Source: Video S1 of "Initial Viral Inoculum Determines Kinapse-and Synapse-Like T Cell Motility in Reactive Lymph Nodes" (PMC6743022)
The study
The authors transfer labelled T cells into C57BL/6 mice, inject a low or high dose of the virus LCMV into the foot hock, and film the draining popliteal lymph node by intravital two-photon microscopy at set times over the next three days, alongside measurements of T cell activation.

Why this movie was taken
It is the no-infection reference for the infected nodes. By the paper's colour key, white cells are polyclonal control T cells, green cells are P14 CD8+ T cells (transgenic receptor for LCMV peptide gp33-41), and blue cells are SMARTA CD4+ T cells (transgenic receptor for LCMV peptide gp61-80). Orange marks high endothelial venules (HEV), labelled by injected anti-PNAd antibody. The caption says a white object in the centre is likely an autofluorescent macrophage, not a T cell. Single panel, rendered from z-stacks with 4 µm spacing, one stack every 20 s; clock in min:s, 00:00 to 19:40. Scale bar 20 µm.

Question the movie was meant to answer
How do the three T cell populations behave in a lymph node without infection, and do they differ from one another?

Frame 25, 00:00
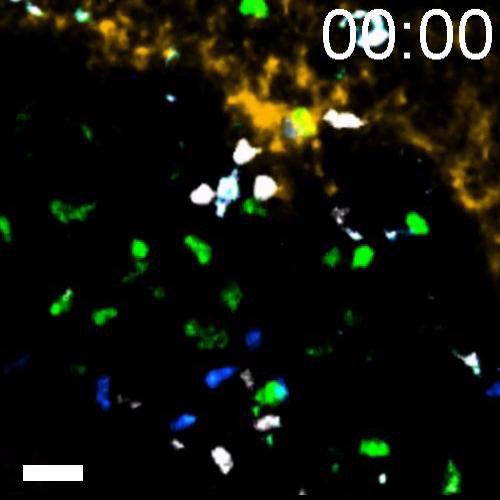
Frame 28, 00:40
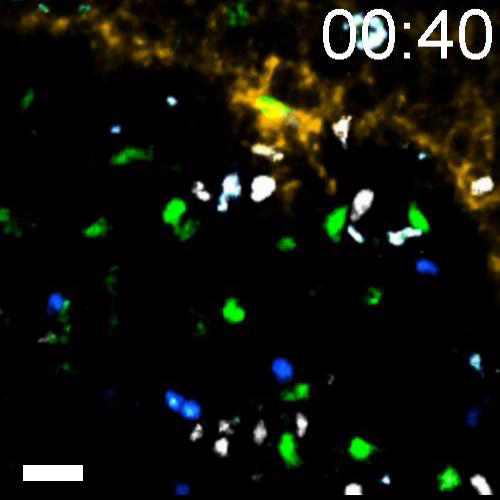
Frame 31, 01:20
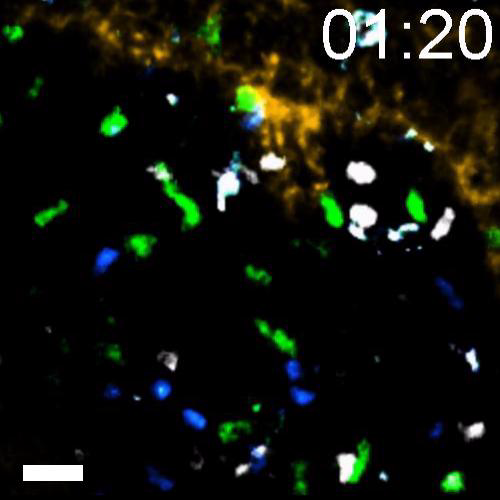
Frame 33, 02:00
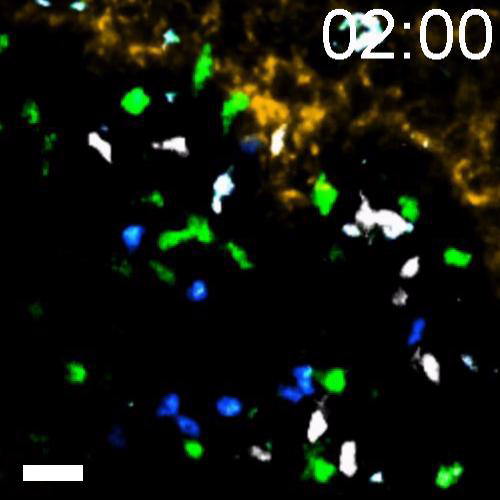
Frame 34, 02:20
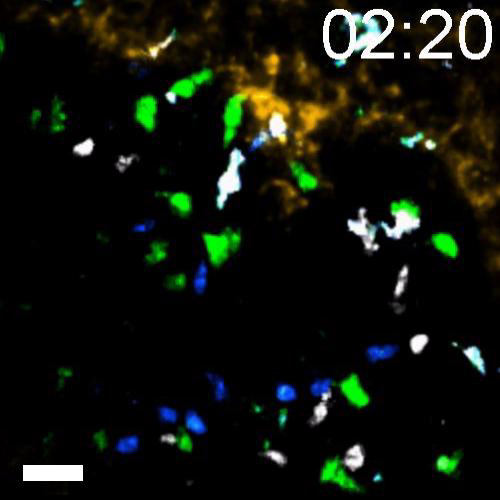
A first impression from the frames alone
A P14 cell, or a succession of them, occupies one end of an autofluorescent cell for the whole 20 min without viral antigen. In the frames, P14 signal lies within about a cell length of the same end of this body from 00:00 to 19:40. It rounds, stretches (15:20, 16:20), frays (16:00), draws slightly off and returns. Established knowledge: naive T cells in resting nodes usually keep contacts for minutes. The only other autofluorescent body with a clear parenchymal position, near the deep right edge, has no comparable resident, so autofluorescence alone does not explain the occupancy. Inference: either one P14 cell is held (self-ligand, phagocyte contact, local niche) or the site is repeatedly refilled. Other P14 cells pass at 02:40-03:20, so identity is uncertain.

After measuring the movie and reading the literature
T cell parks beside a macrophage-like cell
In one film of an uninfected lymph node, where T cells normally keep crawling, one spot at the end of a glowing macrophage-like cell kept a virus-specific CD8+ T cell beside it in all 60 time points, very probably the same cell for at least the last 14 minutes, touching on and off in projection.

Two tests that the strong claim needs cannot be run: depth (raw stacks) and a second uninfected movie. What follows is one site in one film.

Naive T cells in a resting node are expected to keep crawling, touching partners for minutes. Most P14 cells here do, at about 15 um/min, as the paper says. At one arm of a second autofluorescent body, however, a P14 cell is present in 60 of 60 unique stacks. The typical parenchymal point is occupied 10% of the time and none elsewhere keeps a P14 nearby beyond 13 consecutive stacks; SMARTA cells occupy the site 3% of the time. Crowding and the three repeated frames do not explain this.

The signal behaves like a living T cell: normal size and brightness, no red counterpart, rounding, stretching, drawing off and returning. Mean squared displacement flattens at about 20 um2, as for a confined, wriggling cell. Identity is uncertain near 03:00 and 05:30, when another P14 merges. From 06:00 no other P14 comes within about 15 um in the image, so nearly 14 min very probably belong to one cell, unless a swap occurred through depth.

Contact is weaker than occupancy. The projected gap is 1 um or less in 42 of 60 stacks, but exceeds that in 18, sometimes with body and cell clearly apart. The longest unbroken projected contact is about 6 min and spans the identity-ambiguous windows. Brightness of cell and body covaries; area does not. On the 2D track the cell would not meet the paper's arrest threshold (6.3 um/min). Confinement with repeated touching is supported; a synapse is not.

The partner being a macrophage is inferred from autofluorescence. Specific holding is doubtful: in this movie 1 of 3 assessable bodies kept a P14 throughout, the central one for about 5 min of continuous track, and those in Video 2 at most 5 of 89 stacks. Self-peptide recognition, adhesion, stroma and cell damage are untested.

The paper states a complete absence of synapse-like behaviour, yet Fig. 2 plots a P14 near 2.5 um/min and one near 86% arrest, perhaps this cell, and Fig. 2A shows the pair uncommented. The nearest study found antigen-free contacts under 5 min, and naive cells do have brief confined phases.

Verdict: real, rare, single event: a live P14 cell parked beside a phagocyte-like cell, cause unknown.

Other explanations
Local stroma or niche holds the cell, with the body a neighbour or at another depth: about 0.35. For: gaps up to 7.8 um, area covariance absent, 2D render. Against: repeated return to the same arm tip; brightness covaries, weakly diagnostic.
Succession of P14 cells: about 0.4 that at least one swap occurred at 03:00 or 05:30 (a second P14 merges); about 0.05 in plane after 06:00; swap through depth not testable.
Dying, dye-damaged or captured T cell: about 0.15. For: scavengers hold dying cells (established knowledge). Against: elongates, draws off, returns, normal size and brightness. No viability marker.
Part of the body or bleed-through: under 0.03. No red counterpart, moves relative to it.
Chance crowding: under 0.02. No other parenchymal point exceeds 13 consecutive stacks.
Frozen frames: excluded; only three exact repeats.
Atypical donor P14 (pre-activated or memory-like): not testable; compatible with the main explanation.

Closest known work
Nearest: PMC6682365 (passages opened): intravital popliteal node; polyclonal CD4-DC contacts all shorter than 5 min; conjugates of 20 min or more only with antigen-specific cells on peptide-loaded DCs. Same: organ, method, time scale. Differs: CD4, transferred DCs. Our longest unbroken projected contact (about 6 min) barely exceeds its 5 min, so what is left as new is one CD8 cell's whole-film confinement beside an autofluorescent body, not a proven 20-min contact.
PMC10672806 (passages opened): naive T cells in nodes have median confined ratio 0.15, confined time 1.6 min; slow cells tend to stay slow. Same: confinement without antigen exists. Differs: no partner cell.
PMC3530030 (passages opened): review; most T-DC contacts without cognate antigen last 3-5 min, with tonic self-MHC signals. Differs: DCs.
PMC8752671 (passages opened): in vitro, non-cognate CD8-DC contacts brief.
PMC7614509 (abstract only): tingible body macrophages capture dead cell fragments; follicle.
PMC6743022 (source, opened): see above.

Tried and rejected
First colour count and body mask used the wrong window; redone. A continuous 20-min synapse was rejected: 18/60 stacks have gaps above 1 um. Depth matching was inconclusive (area rho 0.18; brightness rho 0.56 but global brightness also varies). The contrast with 'no comparable resident' elsewhere was weakened by the central body's shorter P14 neighbour, itself partly confounded by green fringes of the body and an identity gap at frame 45. The paper's 4 um/min cut-off on my 2D track does not class the cell as arrested. Infected movies were rejected as replicates. Searches found no 20-min steady-state CD8-macrophage hold; the index covers titles and abstracts of open papers only.

